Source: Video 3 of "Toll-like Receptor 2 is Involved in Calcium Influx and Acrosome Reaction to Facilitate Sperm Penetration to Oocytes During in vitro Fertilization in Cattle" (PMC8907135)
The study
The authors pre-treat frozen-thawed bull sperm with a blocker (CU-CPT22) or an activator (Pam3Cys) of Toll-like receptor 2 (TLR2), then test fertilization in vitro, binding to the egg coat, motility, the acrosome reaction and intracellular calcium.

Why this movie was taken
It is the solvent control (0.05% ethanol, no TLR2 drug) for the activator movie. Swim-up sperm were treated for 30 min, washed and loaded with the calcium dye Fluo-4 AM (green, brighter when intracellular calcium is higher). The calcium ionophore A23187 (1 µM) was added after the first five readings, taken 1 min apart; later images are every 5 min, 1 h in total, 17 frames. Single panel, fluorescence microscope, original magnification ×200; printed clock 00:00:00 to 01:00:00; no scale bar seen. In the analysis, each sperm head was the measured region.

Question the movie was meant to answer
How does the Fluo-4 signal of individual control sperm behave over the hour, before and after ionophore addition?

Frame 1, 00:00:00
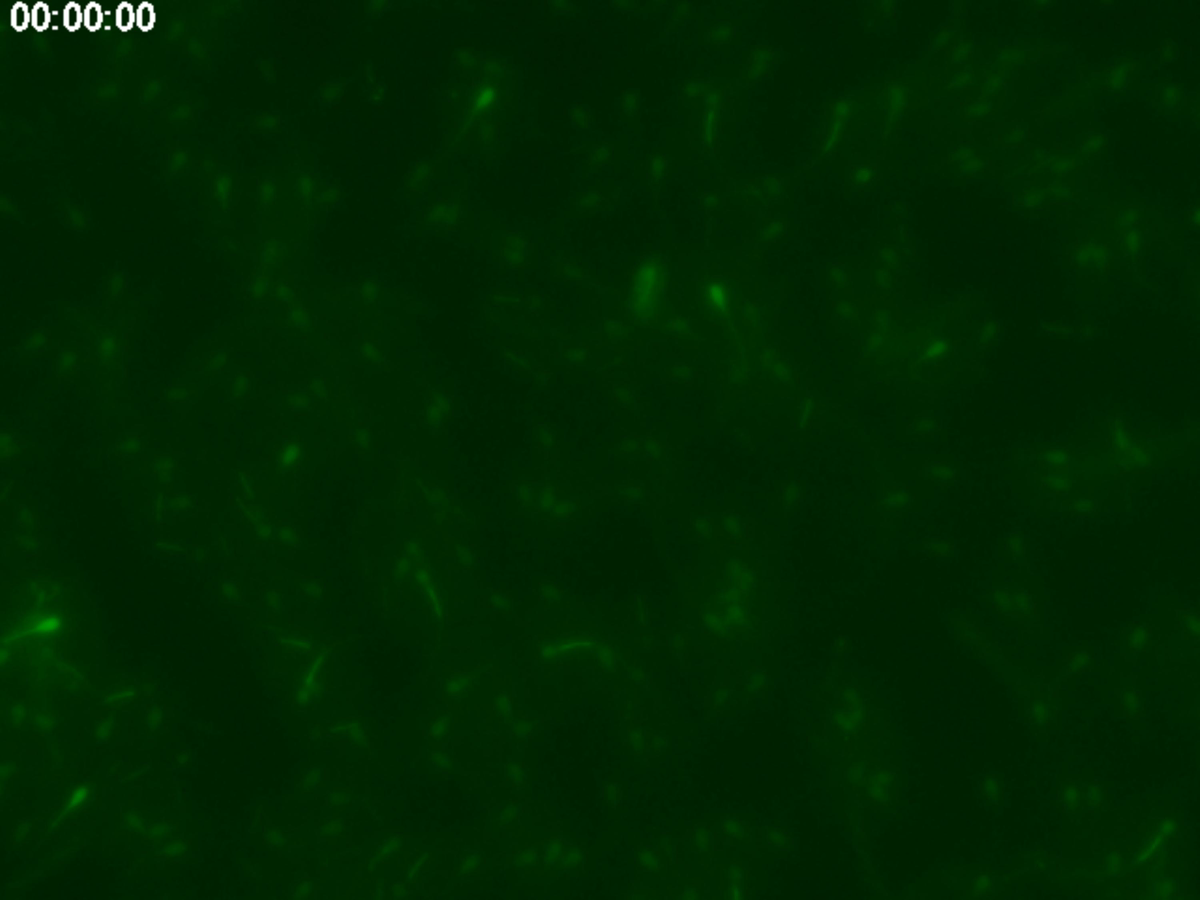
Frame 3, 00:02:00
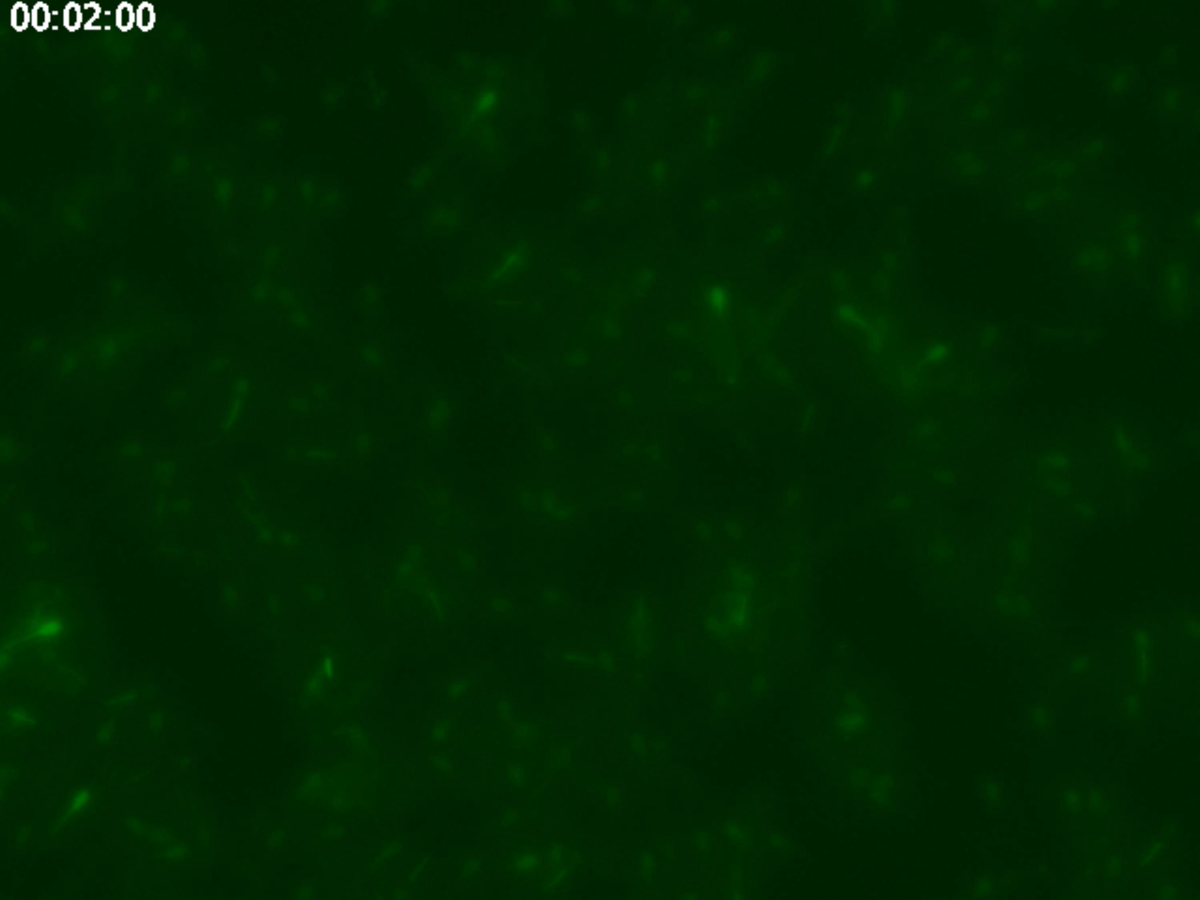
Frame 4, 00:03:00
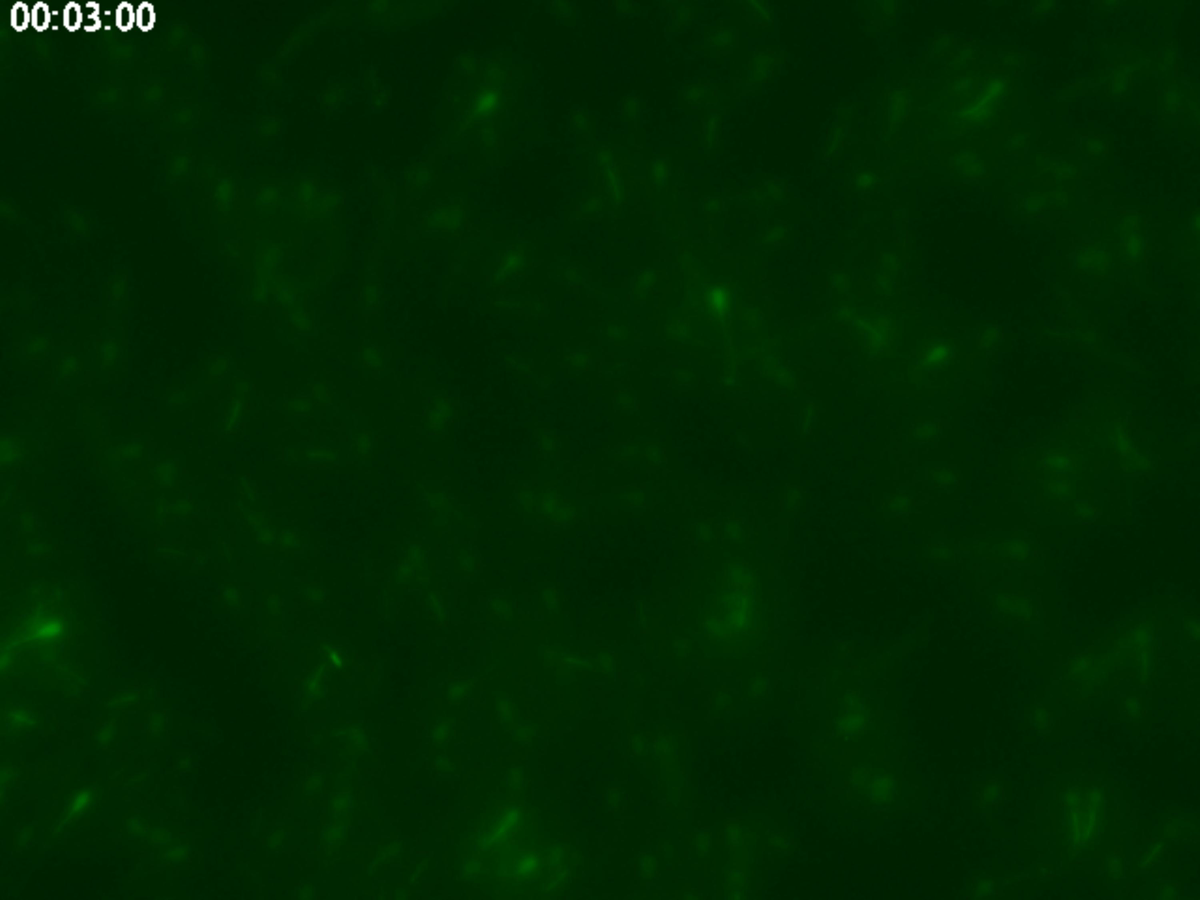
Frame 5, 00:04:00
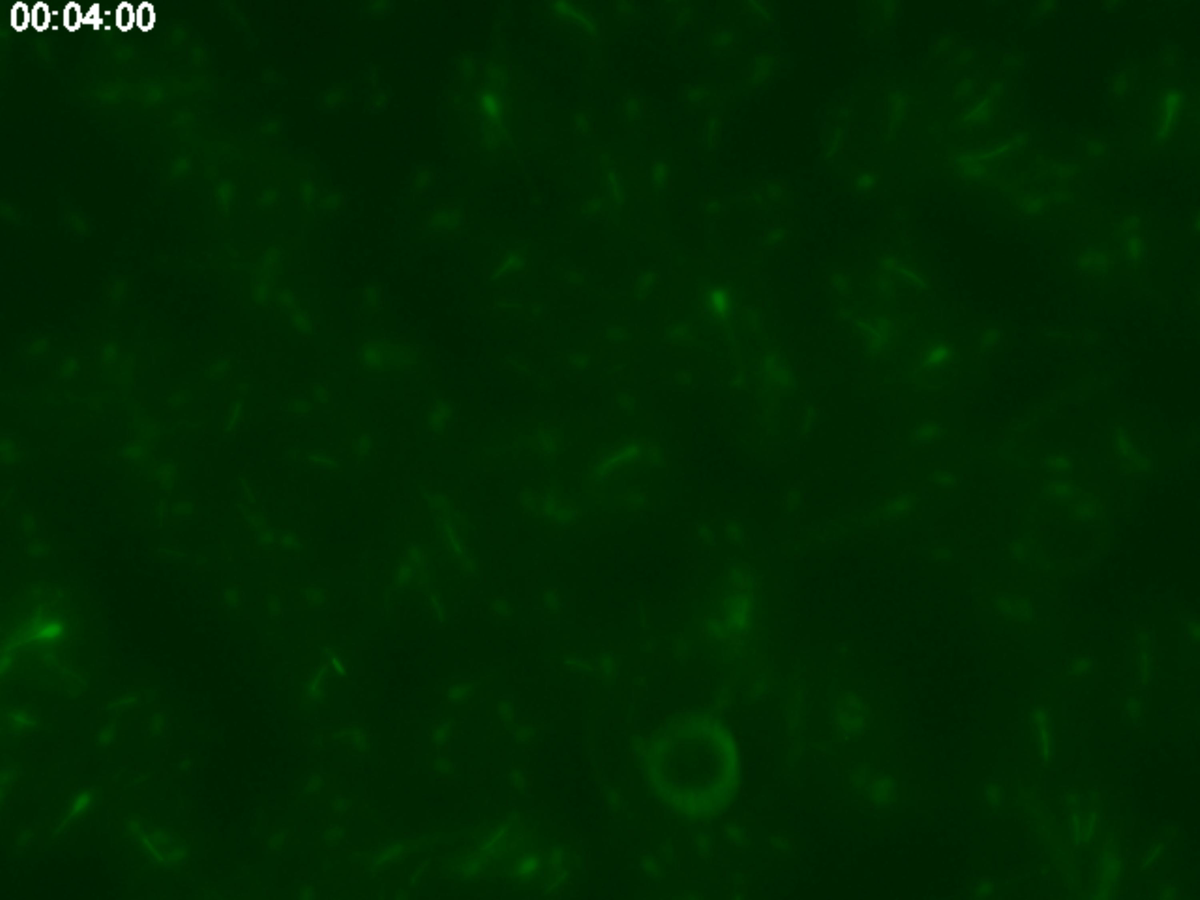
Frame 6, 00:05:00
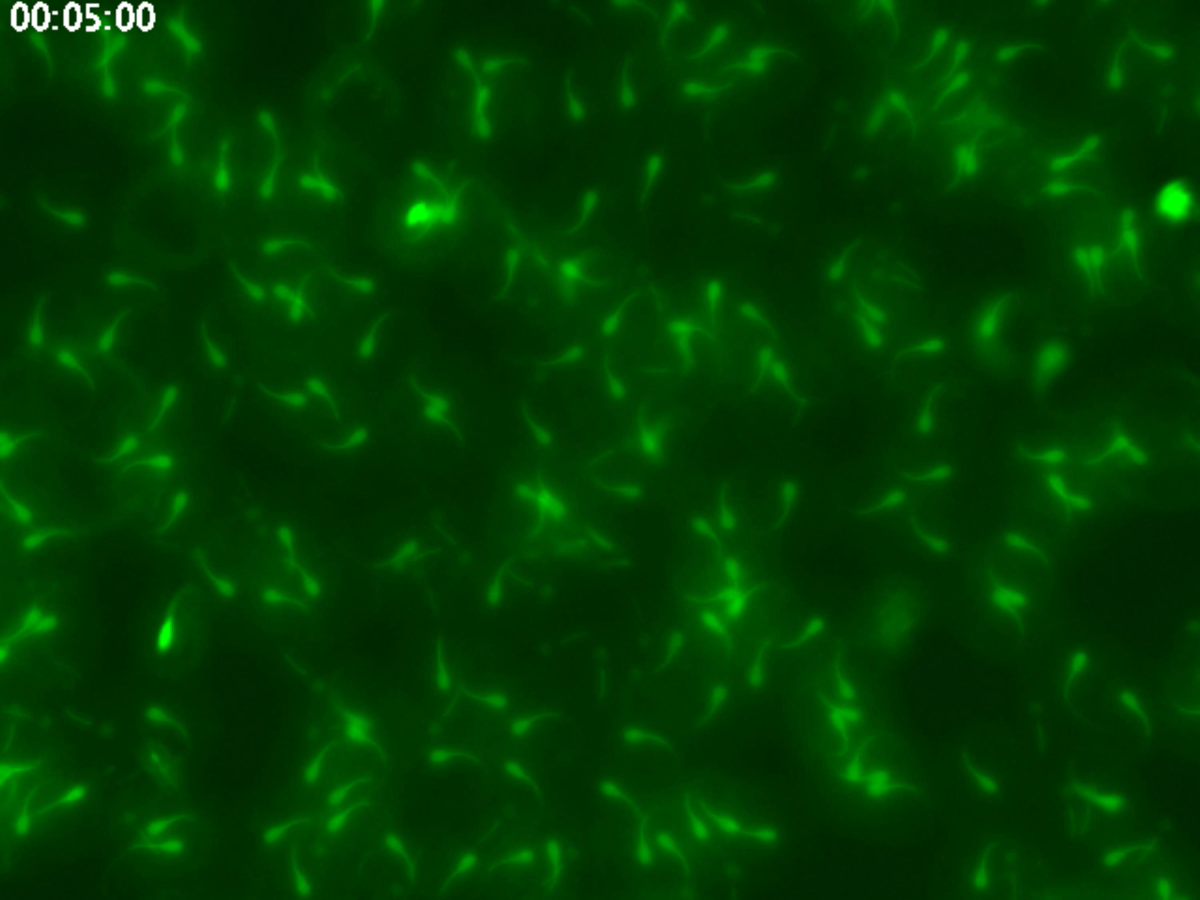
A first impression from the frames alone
Apparent single-cell failures become much rarer after ionophore, although calcium is far higher. Seen: at least a dozen settled sperm light up at the midpiece and fade in the four minutes before A23187. Only three responding sperm were noticed losing their head signal in the following 55 minutes. Per exposure the contrast remains: several events per image before, well under one after. Inference: if calcium overload alone broke membranes, failures should have become more common. Either a fragile subgroup was used up early, or failure needs something that stops with ionophore, such as active beating, energy turnover or a swimming-related stress. Alternatively, many early events are arrests of tethered, beating cells, and once all flagella stop no more can occur. Caveat: the interval grows from one to five minutes and bright neighbours may hide new rods, although a lost head should persist and be countable.

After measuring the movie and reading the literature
Sperm failures become rarer after calcium ionophore
In the four minutes before a calcium-flooding drug, 13 to 16 of roughly 200 settled bull sperm lit up and then stopped responding, against about 5 of a similar number in the following 55 minutes, but without a drug-free hour the movie cannot say whether the drug, the slower imaging or some other change is responsible.

The test that would settle the cause, an hour of the same imaging without ionophore, does not exist in these files, and the paper's own viability plots do not show ionophore protecting sperm. What can be settled is the count.

Before ionophore most settled sperm in the control movie are faint head spots. Sixteen suddenly show a bright midpiece, sometimes a bright head, and fade to a thin rod with a dim dot. On recheck, 12-13 are still in place after ionophore and stay dark while 175 settled neighbours light up; the other three had left, so their state is unknown. For the 12-13, arrest of a beating tail is not enough: they also lost the ability to respond. Calling this membrane failure is inference.

About six more cells are lost in the interval that contains ionophore addition, which the first reader did not count. Then losses become scarce: none in frames 7-10, and four clear plus one probable by one hour. Per exposure the fall is 6-8-fold (13 vs 5, p=1e-4; 16 vs 5, p=5e-6) and survives doubling the late losses (12 vs 10, p=0.008). Inserted artificial losses were all recovered, 178/178. The criteria differ between the periods, however, and 56 ended tracks were not inspected singly. The three other movies also fall, strongly in Videos 2 and 4 (7 vs 0; 12 vs 2) and weakly in Video 1 (about 11 vs 9), where a lower count loses significance.

Why is open. All four movies change imaging interval and receive ionophore together. Exhaustion of fragile cells is not supported by the main movie, where counts rise (2, 2, 5, 7), nor by Video 4, which is level by eye; I withdraw an automatic count that suggested a decline. Suppression by ionophore, perhaps by stopping beating, is possible, but my attempt to measure beating failed. Plotted samples kept an hour in the dark are 26% and 14.5% propidium-positive without ionophore and about 28% and 36% with it. Since the early movie rate would kill most cells in an hour, I favour a slide or imaging effect, at about 45%; the lamp's state between frames is not given.

That A23187 can leave sperm motionless but alive is known in mouse (PMC5024339). What remains new is only the before/after single-cell count, which I did not find in print or in the source's Figures 1, 6 and 7, supplement or retrieved text. Figure 7 plots only cells that respond and plateau.

Needed: no-ionophore hour, matched intervals, shuttered light and propidium iodide.

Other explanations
1. Ionophore state itself suppresses failure (flagellar arrest, less energy turnover), about 20%. For: 0 losses in frames 7-10 (12 vs 0, p=7e-4) and A23187 is reported to leave motionless sperm alive. Against: PI is not lower with ionophore; about 6 losses in the very interval of addition; fully confounded with imaging interval. Beating was not measured: head jitter 0.33 px before vs 0.05 px after, but failed cells gave 0.67 px before, so it tracks signal level.
2. A fragile subgroup used up, about 20%. Against: main movie 2, 2, 5, 7 (strict 0, 2, 4, 7; halves 2 vs 11, p=0.02, partly because earlier failures had longer to drift off) then about 6. My earlier use of Video 4 (automatic 5, 3, 1, 0) as support is withdrawn: by eye it is about 4, 2, 3, 3. For: a subgroup ending abruptly cannot be excluded.
3. Counting bias (different criteria, dim cells, crowding), about 15%. For: Video 1 is sensitive to the count. Against: synthetic late losses recovered 178/178; doubling late losses leaves p=0.008.
The first reader's arrest-only reading of early events is insufficient for the 12-13 cells seen not to respond; it remains possible for the three that left.

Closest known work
Nearest: PMC5024339 (opened in passages): mouse sperm stopped by A23187 are alive and regain motility when it is removed. Same: high calcium need not kill quickly. Left as new: a per-cell failure count before vs after addition in bull sperm, with cause unresolved.
PMC11560130 (opened in passages): Fluo-4 mouse sperm, ionomycin, midpiece changes and motility arrest after acrosomal exocytosis; states that whether sperm die during or after exocytosis remains to be elucidated. No before/after failure rate found there.
PMC8490572 (opened in passages): stallion sperm with 10 µM A23187 lose motility at 1 h and membrane integrity at 2 h; an apparent early gain in integrity is an agglutination artefact.
PMC13627754 (search opening only): boar sperm motility loss with 4-Br-A23187.
PMC8907135 (source).

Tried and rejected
Head jitter as a measure of beating: signal-limited. Automatic new-dim-rod counts after ionophore (13, 10, 8, 4, 2, 6, 1, 1, 1, 2 in frames 6-15): these would suggest many more post-ionophore events, but of the 48 sites I enlarged 18 and most were dots, old rods uncovered, debris or tails; the rest were seen only as thumbnails, so some real ones may be missed. Silent no-rod sites at frame 6 (22): many already faint in frame 1, not counted. Fading rods in frame 1 (4 main, 24 Video 1): could be earlier failures or general fading, not counted. 62 tracks ended after ionophore but only 6 met the loss criterion; the other 56 were not inspected singly. Video 4 depletion trend: withdrawn after viewing. Claim that all 16 early cells failed to respond: narrowed to 12-13.

